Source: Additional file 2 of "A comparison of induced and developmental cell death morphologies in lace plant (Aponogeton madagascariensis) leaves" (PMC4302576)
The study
Lace plant leaves form holes by developmental programmed cell death (PCD). The authors apply heat, salt, acid or base to leaf cells that lie outside the hole-forming zone, film them live, and compare their morphology with that of developmental PCD.

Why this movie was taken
It is the untreated control for the stress movies. A piece (about 5 mm²) of a window-stage leaf was mounted in distilled water at ambient temperature under a sealed cover slip. The field shows NPCD cells, from the 4-5 cell layers next to the veins, which do not take part in developmental PCD. Single panel, colour DIC light microscopy, no added stain; the pink colour is anthocyanin in vacuoles of the underlying mesophyll cells. The paper follows chloroplasts, nucleus, vacuole, vesicles and plasma membrane in such cells, but nothing is labelled in these frames. About 6 h are shown in 1 min (about 360× speed); many frames are repeats. No clock or scale bar is visible.

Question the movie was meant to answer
How do untreated cells look and behave over the observation period under these mounting and imaging conditions?

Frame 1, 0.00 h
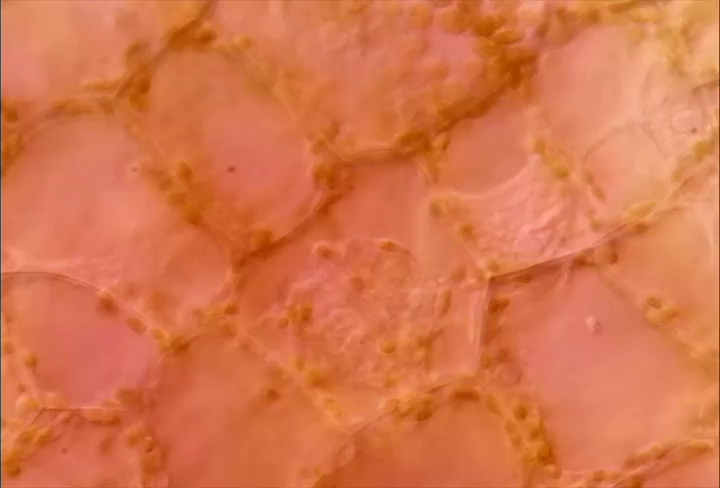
These are living leaf cells of lace plant, each filled mostly by a large vacuole that presses a thin layer of cytoplasm against the wall. Chloroplasts sit in that cytoplasm, strung along the cell borders. In healthy cells the tonoplast keeps the vacuolar contents apart from the cytoplasm, turgor holds the protoplast against the wall, and actomyosin streaming moves organelles. Anthocyanin, which in lace plant lies in mesophyll vacuoles [PMC3118178], tints the field from below, so its retention reports the mesophyll more than the surface cells.

Cells near the veins normally survive while those in the centre of each areole die to form a hole. This untreated control asks whether these survivors stay intact for six hours in water under a sealed cover slip, where gas exchange may become limiting.

At the start the cells look intact and turgid. The cell at the far right holds a granular body with a pale rounded outline inside, joined to the opposite side by a thin line across the vacuole. This is probably its nuclear region (nucleus, or nucleolus within it), moored by a transvacuolar strand; the dark dot beside it is fixed in the optics. Granular areas in the central cell and its right neighbour are probably cytoplasm, perhaps around nuclei, seen face-on. A single frame cannot show streaming.

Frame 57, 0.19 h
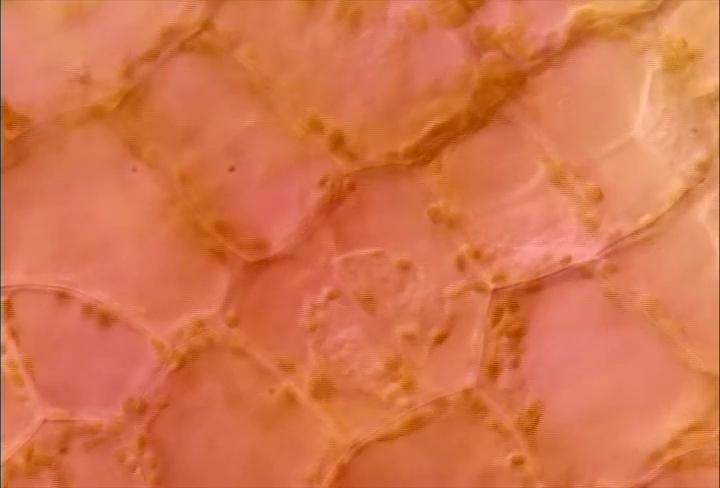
The cells are alive and actively moving their cytoplasm. In the central cell, the granular patch over the vacuole keeps reshaping and splits along a line into two lobes. A file of chloroplasts briefly forms a hooked strand reaching to the cell corner, then breaks up. In the cell to its lower right, chloroplasts bunch along the shared wall and then spread out again. The walls hold their pattern, so these are movements inside the protoplasts. Actomyosin transport along shifting strands is the likely driver, though actin is unlabelled and individual chloroplasts cannot be followed reliably.

At the far right, the thin line shifts its angle and its junction with the granular body but keeps joining that body to the chloroplast row on the opposite side. Such movement, with the walls still, marks it as a transvacuolar strand. In other lace plant leaf cells, strands link the periphery with the nucleus and carry chloroplasts [PMC3118178], which supports reading the body as the nuclear region.

In the right neighbour, the curved edge of the granular area has moved toward the lower wall. That favours a mobile cytoplasm-vacuole boundary, probably tonoplast, over a fixed mesophyll outline. I see no general protoplast retraction, so this looks like normal activity.

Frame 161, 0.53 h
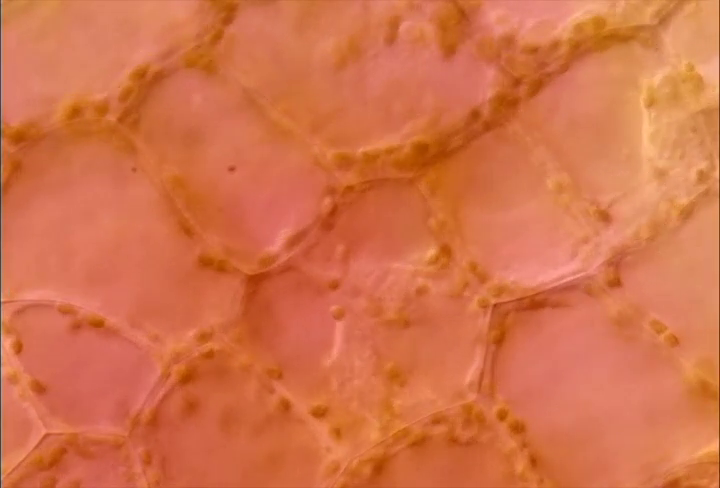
The cells keep streaming and redistributing organelles, with no move toward death. In the large upper cell, the thick chloroplast band along its lower wall slides along that wall, then thins into a looser row. The lower-right cell likewise loses most of the cluster beside the central cell. Clumping is therefore reversible here, and probably reflects traffic along actin-rich cortical cytoplasm; sharper focus may exaggerate the separation.

In the central cell, the rounded granular patch opens into looser strands. Chloroplasts gather near its right wall, then partly disperse, and one now sits at the end of a short, straight thread that is probably a transvacuolar strand.

At the far right, the strand from the granular body to the opposite side persists until about 0.48 h and is gone from view by 0.53 h. The body keeps a sharp, faceted edge and gathers chloroplasts at its upper end. Meanwhile chloroplasts line the lower wall of the same cell, so the clear space between is vacuole bounded by cytoplasm and not a gap left by a shrinking protoplast. Remodelling of such strands needs an intact tonoplast and a working cytoskeleton, which argues for living cells.

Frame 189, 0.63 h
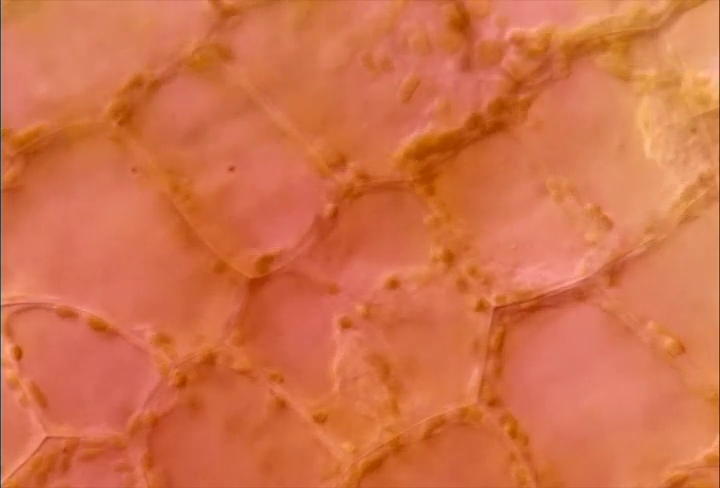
The cells continue to move cytoplasm in bulk. In the large upper cell, the chloroplasts along the lower wall first bulge into a lumpy band, then draw along the wall toward the upper right. Over a few minutes they pack into a dense mass, leaving the wall behind them nearly bare. The loosening I described earlier has therefore reversed. Actomyosin-driven streaming probably carries the group, with crowding where flow slows at a bend. Oval chloroplasts lie well separated elsewhere in this cell, so clumping is local.

In the central cell, the straight thread is soon lost and the granular patch narrows, with chloroplasts regrouping along its margins, as expected if strands are being remodelled.

At the far right, the granular body stays beside the wall without its strand, while chloroplasts at its upper end spread out along the cell margin and its edge softens. This fits cytoplasm flowing around a nuclear region that bulges into the vacuole, although a focus shift could contribute. I see no general retraction.

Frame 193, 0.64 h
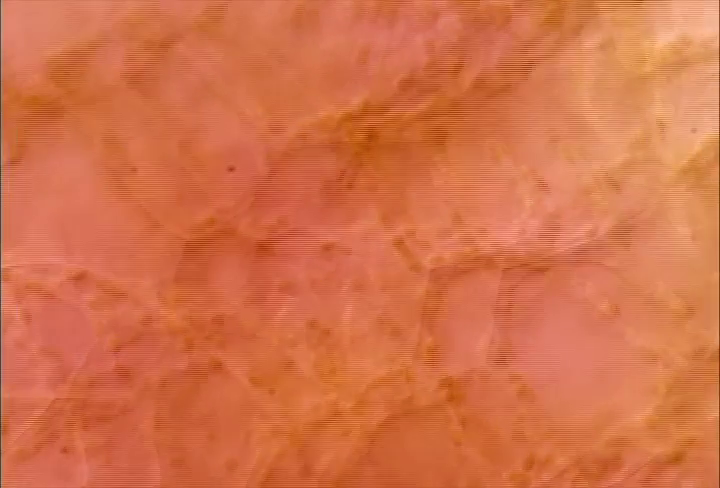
The cells show no biological change I can read in this interval of under a minute. The whole tissue has shifted under the lens, and this frame mixes views from different positions. The wall between the central and lower-right cells appears twice, side by side, while the small dark specks that probably lie in the optics stay put. Walls joined across a leaf cannot jump together this fast by growth, so the doubled wall is neither a new division wall nor a protoplast pulling away. A stage or specimen shift, perhaps with refocusing, is the likely cause.

The dense chloroplast mass in the large upper cell now looks smeared and broken up, but that cannot be taken as dispersal, and streaming cannot be followed here. Pigment still tints the cell interiors, with no obvious sudden loss, although blending would hide a small leak. Whether the tonoplasts and plasma membranes remain intact has to be judged once the view settles, matching cells by their wall pattern.

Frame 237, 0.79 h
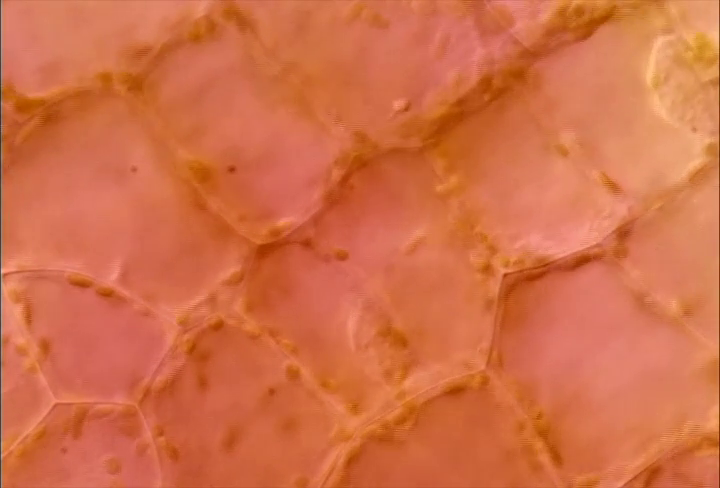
The cells are still intact and streaming now that the view has settled. Walls are single and sharp and protoplasts fill their cells, so the disturbance left no visible injury.

The clearest event is in the cell at the left. From about 0.65 h a strand cuts across its lower corner, swings to bridge two walls at 0.67 h with a chloroplast-like swelling on it, and by 0.70 h has drawn back to the corner. At 0.76 h a short spike stands on the lower wall and then shrinks. The neighbouring walls stay still and sharp, so these are very probably transvacuolar strands being made, moved and withdrawn, which needs an intact tonoplast and probably an active actin cytoskeleton.

In the large upper cell, the chloroplast band along the lower wall thins from its lower-left end. The cluster between the central cell and its right neighbour bulges, then loosens into a broken row. In the central cell, the curved edge beside the chloroplast patch keeps changing shape.

At the far right, the edge of the granular body becomes rounder, pulling clear of the lower wall. This looks like the nuclear region bulging as a dome into the vacuole; local protoplast retraction is a weaker alternative.

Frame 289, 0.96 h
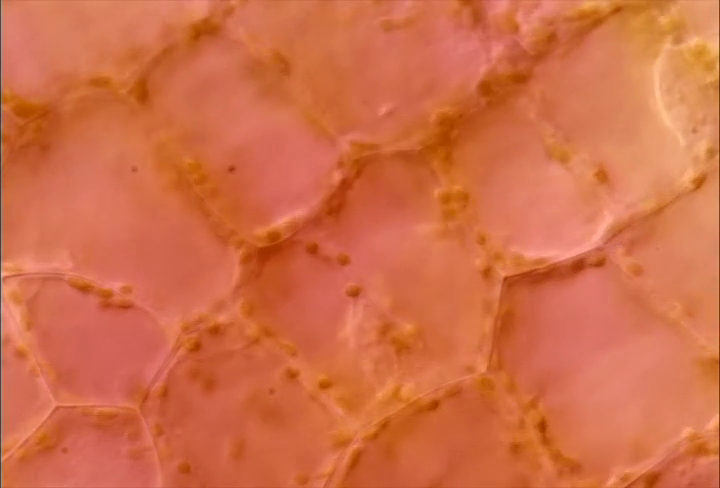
The cells keep remodelling the boundary between cytoplasm and vacuole. In the right neighbour of the central cell, the wrinkled cytoplasm along the lower wall briefly forms a small loop, then from about 0.88 h settles into a smooth arc across the lower-right corner. This arc is probably tonoplast bounding cytoplasm gathered in the corner. Slight protoplast retraction could look similar, but chloroplasts still line the adjoining walls.

Transport is uneven. Chloroplasts bunch along this cell's left side, while two on the oblique line crossing it barely move, perhaps held in thin cortical cytoplasm over a wall in another layer. In the large upper cell, the lower band breaks into separate clumps. In the central cell, a chloroplast arrives at the tip of a pale spike by 0.96 h, consistent with carriage along a strand.

At the far right, the rounded edge of the granular body opens into a longer arc reaching back toward the lower wall. A nuclear region under a flexible tonoplast would change outline like this as cytoplasm flows round it, and the repeated reversal does not suit progressive retraction.

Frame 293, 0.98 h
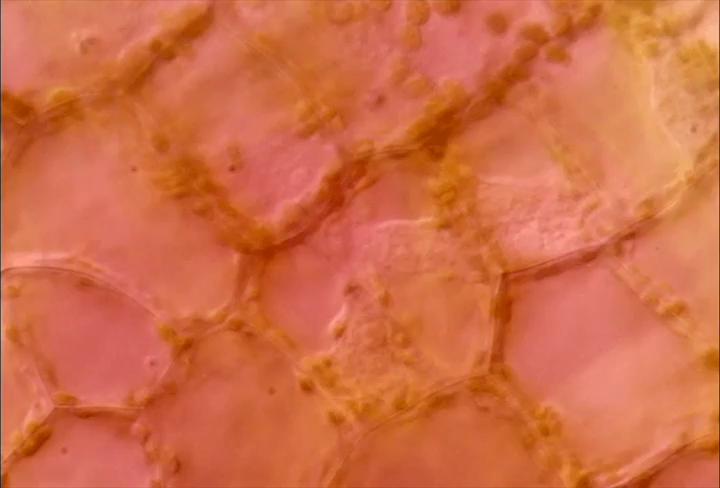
The cells remain intact, and this frame mainly shows more of their cytoplasm. Within about a minute, granular sheets appear in the central cell, its right neighbour and the large upper cell, while the wall junctions hold their places. Such a simultaneous change is better explained by a new focal depth, or a gap in the recording, than by a sudden response of the cells. The sheets are probably peripheral cytoplasm seen face-on against the vacuole, so the denser chloroplast bands need not mean clumping.

In the right neighbour, wrinkled cytoplasm now covers the lower part where I described a smooth arc, so that arc was probably one optical slice of a deeper cytoplasmic pocket. A pale, smooth, rounded body more than twice as wide as a chloroplast lies inside the wrinkled area. It is probably the nucleus, or a nucleolus within a larger nucleus, and a body much like it lay here at the start. The wrinkled area is therefore probably the cell's nuclear region and not an injury response.

In the central cell, the sheet ends at a sharp edge below the upper wall. At the far right, granular, chloroplast-bearing material reaches the edge, further favouring cytoplasm over retraction.

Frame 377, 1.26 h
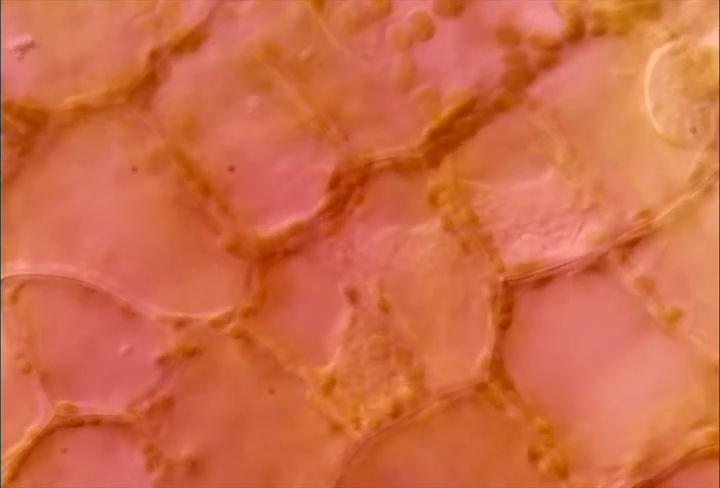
The cells keep streaming and reshaping their cytoplasm without a visible loss of compartments. In the central cell, the sheet below the upper wall fades while the lower granular patch loosens, rounds up and by 1.26 h draws into a tapered mass, with a chloroplast at each of its two upper tips. Cytoplasm is probably being pulled into strands by the actin network, although focus could hide part of the sheet.

In the right neighbour, the pale rounded body keeps its place near the lower wall while the granules and strands around it change. That suits a nucleus or nucleolus resting in streaming cytoplasm. The clumped chloroplasts on this cell's left spread into a row along the wall, so this clumping too is reversible.

In the cell at the left, a long curved strand stands on the lower wall at 1.20 h, with a small swelling at its foot, and is gone by 1.25 h. The walls stay in focus throughout, so this is probably another short-lived transvacuolar strand.

At the far right, the edge of the granular body rounds up again from about 1.12 h and curls clear of the lower wall, as a domed nuclear region under a flexible tonoplast would.

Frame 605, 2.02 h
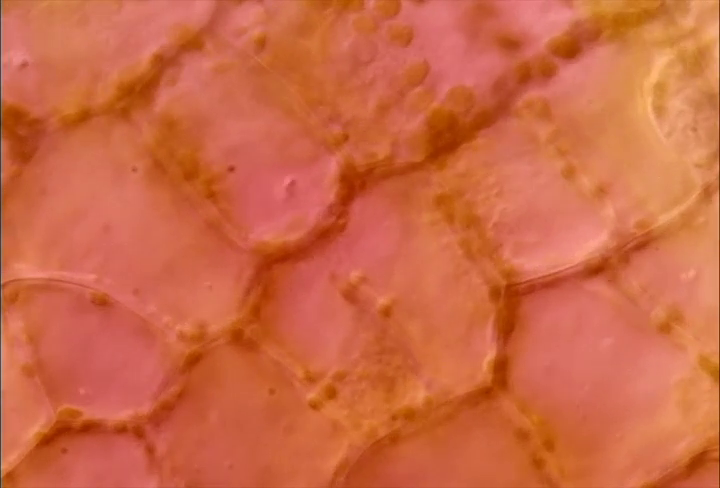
The cells keep streaming and reorganising their cytoplasm, still without signs of death. In the large upper cell, oval chloroplasts sharpen into a single file running down to the lower wall and keep nearly the same positions from about 1.45 to 1.8 h. They are about twice as wide as those lining the surface cells, so they are probably mesophyll chloroplasts coming into focus, in a layer that rearranges slowly, and not a file assembled by rapid streaming.

In the central cell, the tapered mass settles into a lower patch beside the bottom wall, while two chloroplasts remain together above it, perhaps tethered to a thin strand. A wrinkled sheet near the upper wall returns around 1.51-1.64 h and fades again. In the right neighbour, the pale rounded body is sharpest at 1.67-1.71 h, higher in the cell than before. By 2.02 h a smooth-edged vacuolar area replaces it, so the nuclear region has moved or left focus.

At the far right, the curled edge reopens toward the lower wall with chloroplasts behind it, again favouring a mobile boundary around the nuclear region. Small refractile bodies appear intermittently over vacuoles, possibly inclusions drifting through focus.

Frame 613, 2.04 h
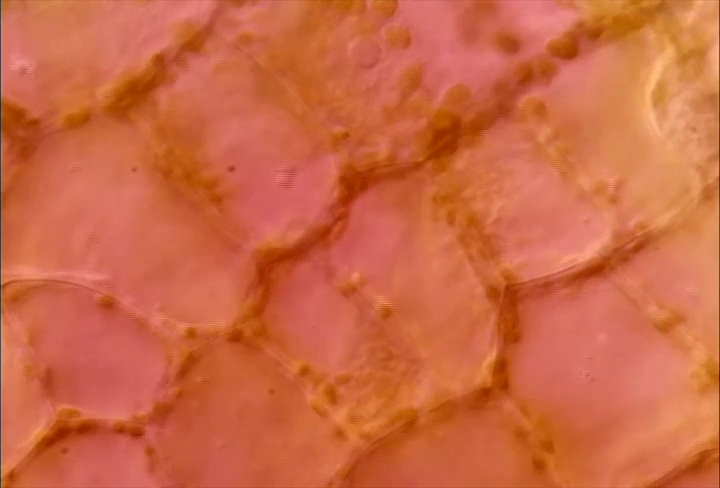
The cells keep streaming, and fine particles jiggle in their vacuoles, so over about a minute they still look alive. In the lower-right cell, chloroplasts bunched under the upper wall spread into a longer file toward the junction with the central cell, while a thin pale strand at that wall shows briefly and is gone. Actomyosin transport in the cortical cytoplasm probably drives this.

Small refractile bodies over this vacuole and in neighbouring cells change shape and place from frame to frame, and their comb-like streaks mean they moved within a single video frame. That fits Brownian motion of inclusions in fluid vacuolar sap better than the drift through focus I suggested, though it does not prove an intact tonoplast.

In the central cell, the paired chloroplasts stay put along a straight line that also divides pigmented from paler areas. My tethering strand may therefore be the border of an underlying mesophyll cell. Pigment stays confined and the far-right edge barely changes.

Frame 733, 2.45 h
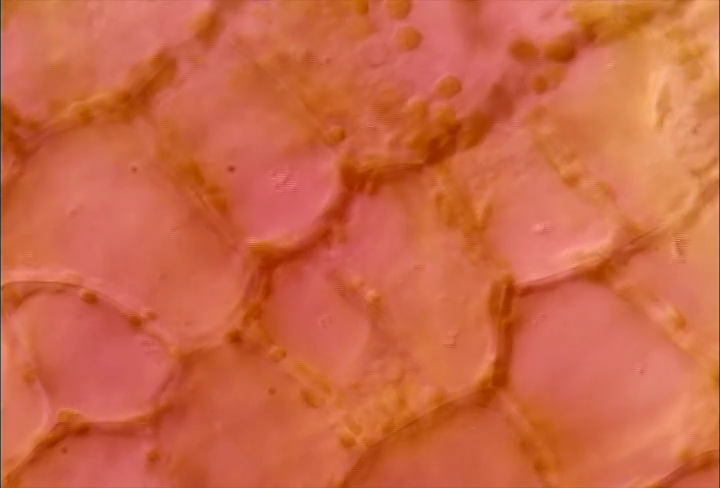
The cells remain alive, but chloroplast movement differs sharply between sites. In the large upper cell, the dense cluster on the lower wall loosens into separate oval chloroplasts, and from about 2.24 h a gap opens between it and the group farther along. These are the larger, probably mesophyll, chloroplasts, and they shift over tens of minutes; actomyosin movement is likely, with some help from focus. A pale ring stays near the middle of this cell, probably a nucleus or nucleolus. On the oblique line across the right neighbour, two chloroplasts hold almost the same positions from 2.18 h. That partly revives the idea of a quieter layer, perhaps the border of underlying mesophyll cells.

In the central cell, the granular patch sinks toward the bottom wall and a smooth pigmented area shows more clearly beside it. The paired chloroplasts persist until about 2.38 h, then become hard to resolve, possibly through focus.

In the pigmented cell above the central one, the refractile body, compact at 2.0 h, now spreads into a cluster of grains. It jiggles without travelling, supporting Brownian motion in sap. At the far right, the long arc shortens into an irregular fold amid granular material, which fits a flexible tonoplast over the nuclear region.

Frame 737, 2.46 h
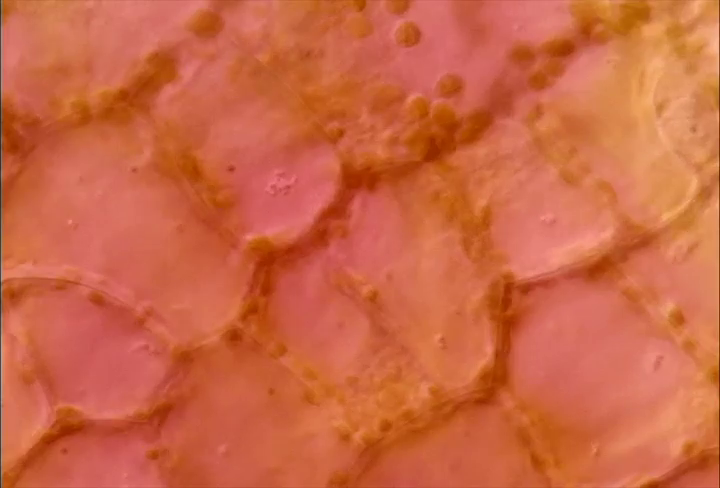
The cells stay alive and compartmented, but most of this change, in under a minute, is probably a new focal plane or a gap in the recording, because chloroplast outlines and vacuolar inclusions sharpen in many cells at once while wall junctions hold their places.

At the far right, the irregular fold is replaced by a long smooth edge sweeping down to the lower wall. Beyond the edge, within the granular, chloroplast-bearing material, a rounded outline comes into focus with a chloroplast beside it. Together with the pale body seen in this place at the start, it makes this very probably the cell's nuclear region, coated by cytoplasm and tonoplast; the dark dot over it is debris in the optics and not a nucleolus. Local protoplast withdrawal would not explain a rounded body here.

The refractile body in the pigmented area above the central cell resolves into a cluster of tiny grains, probably a loose aggregate of inclusions. In the central cell, the paired chloroplasts are clearly still in place, so their apparent loss was focus.

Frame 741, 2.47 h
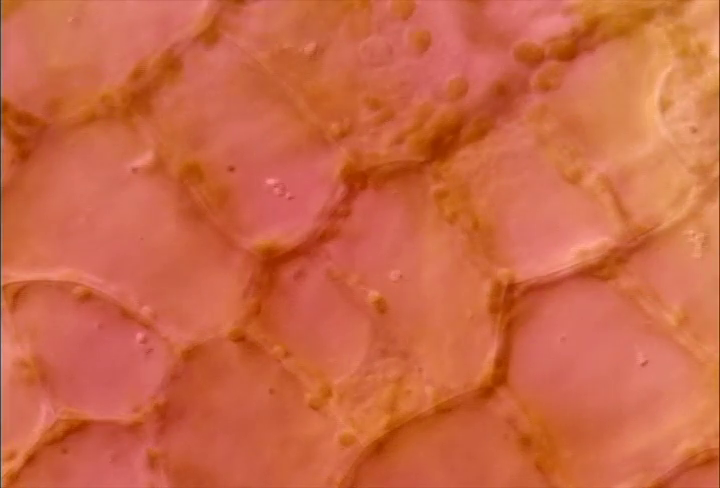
The cells stay alive and compartmented, and their apparent upheaval in about half a minute is mostly focus passing through different depths. The large upper cell's separate chloroplasts disappear and then return in much the same places, so they were not lost or dispersed.

At the intermediate depth, the oblique lines through the central cell and its right neighbour sharpen into thin, straight, roughly parallel borders. This strengthens the view that they are walls of an overlapping cell layer. The paired chloroplasts in the central cell probably sit against such a border, so my earlier transvacuolar strand reading there was too confident. Some granular sheets may also belong to that other layer.

Above the central cell, the loose grains come back as a few rounder bodies in a short chain, probably vacuolar inclusions jostling in fluid sap, although focus also alters their shape. At the far right, the edge again ends short of the lower wall. Its long sweep may therefore have been a single optical slice, and I would not read the change as retraction. Pigment stays confined.

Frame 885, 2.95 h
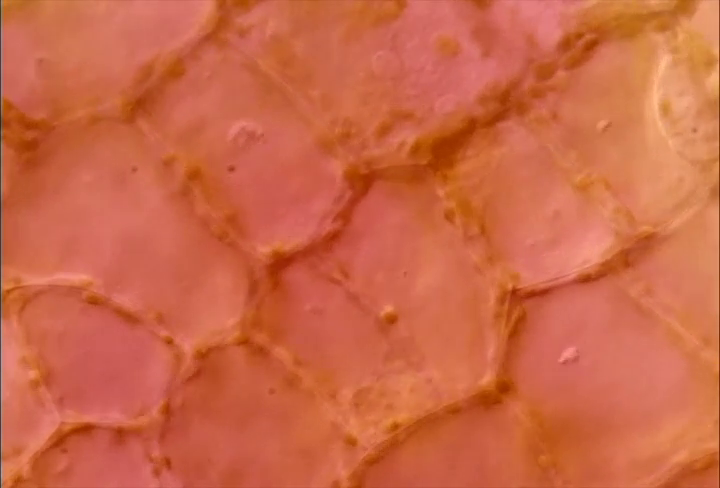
The cells stay alive and compartmented, with slow rearrangement at some sites and little at others. In the large upper cell, the separate chloroplasts at the right end of the lower band draw into a closer file along the wall, while the dense mass nearer the central cell persists, as uneven cortical streaming would produce. The pale ring in this cell shifts only slightly, as a nucleus or nucleolus might. A chloroplast midway along the oblique line toward the far right barely moves, supporting a quieter, overlapping layer.

Above the central cell, the inclusion aggregate changes from a chain to a compact clump to a loose ring. It also travels away from the lower wall, so my "jiggles without travelling" was too narrow. Slow drift in sap, perhaps stirred by adjacent streaming, probably adds to Brownian motion.

In the central cell, the curved pigmented boundary fades and the granular patch settles against the bottom wall. At the far right, the edge becomes a fuller, rounder outline around chloroplast-bearing material, again a dome with cytoplasm and organelles inside. That fits the nuclear region bulging into the vacuole and gives no sign of spreading retraction.

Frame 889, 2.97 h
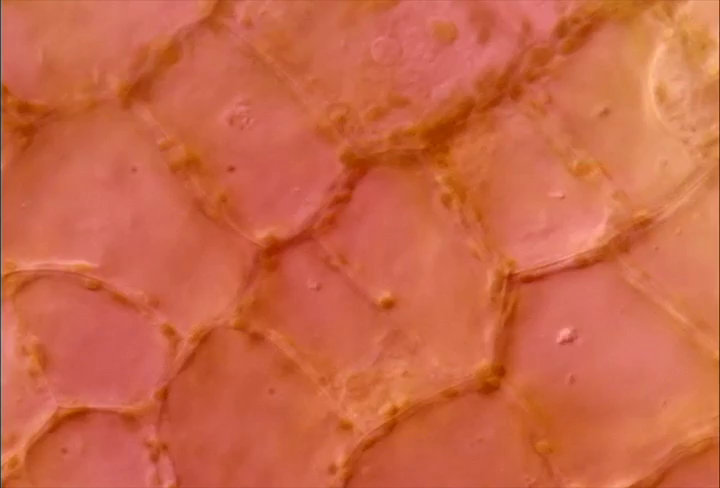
The cells stay alive and compartmented. Walls, chloroplasts and vacuolar inclusions have moved together by the same amount while the specks in the optics stayed put, so the specimen shifted under the lens, with a change of focus, and little of the difference over this minute is cellular.

Measured against their walls, the inclusion clusters above the central cell and in the lower-right cell have barely moved. A small body near the far right flips from bright to dark, as DIC contrast does through focus, so the slow drift I described earlier is not evident here. The chloroplast on the line in the central cell also keeps its place, and the line itself sharpens, again fitting the border of an overlapping layer.

In the right neighbour, a smooth arc stands out across the lower-right corner, where one appeared at 0.88 h. The tonoplast probably still bounds, or has re-formed around, a cytoplasmic pocket there. At the far right, the domed outline becomes less complete as focus changes, while the chloroplast inside it keeps its place.

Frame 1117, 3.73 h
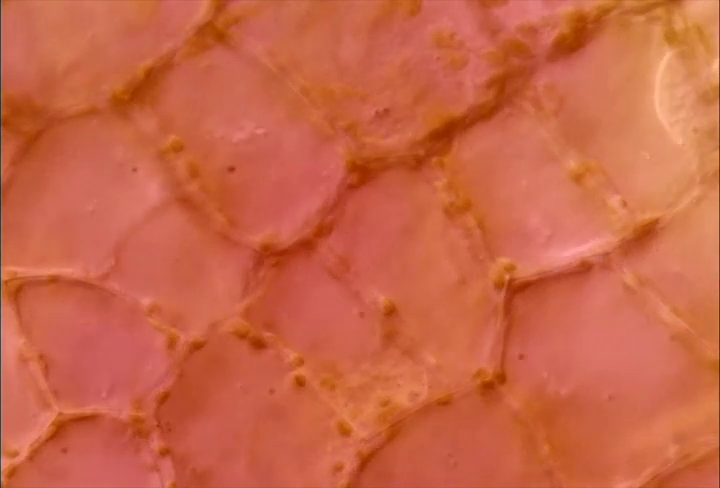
The cells are still compartmented and moving, well past three hours under the cover slip. In the cell at the left, a strand forms again. From about 3.45 h a spike on its lower wall appears, vanishes and returns at a changed angle within a minute or two. By 3.68 h a second stub stands on the opposite wall, and a faint curved line joins the two. The walls beside it stay in focus, so a mobile transvacuolar strand or tonoplast fold is likelier than a fixed border below, though a border could contribute to the faint line; nothing shows a division.

In the cell above the central one, the inclusion aggregate travels toward the wall junction with the central cell until about 3.47 h, then returns and is loosely strung out by 3.73 h. Walls shift far less, so stirring of the sap, probably by streaming, again seems to add to Brownian motion.

In the right neighbour, granular cytoplasm clears from the upper corner, and the lower-right arc flattens toward the wall. The chloroplast cluster on its right oblique line barely moves. At the far right, the domed edge narrows to a crescent without spreading through the cell.

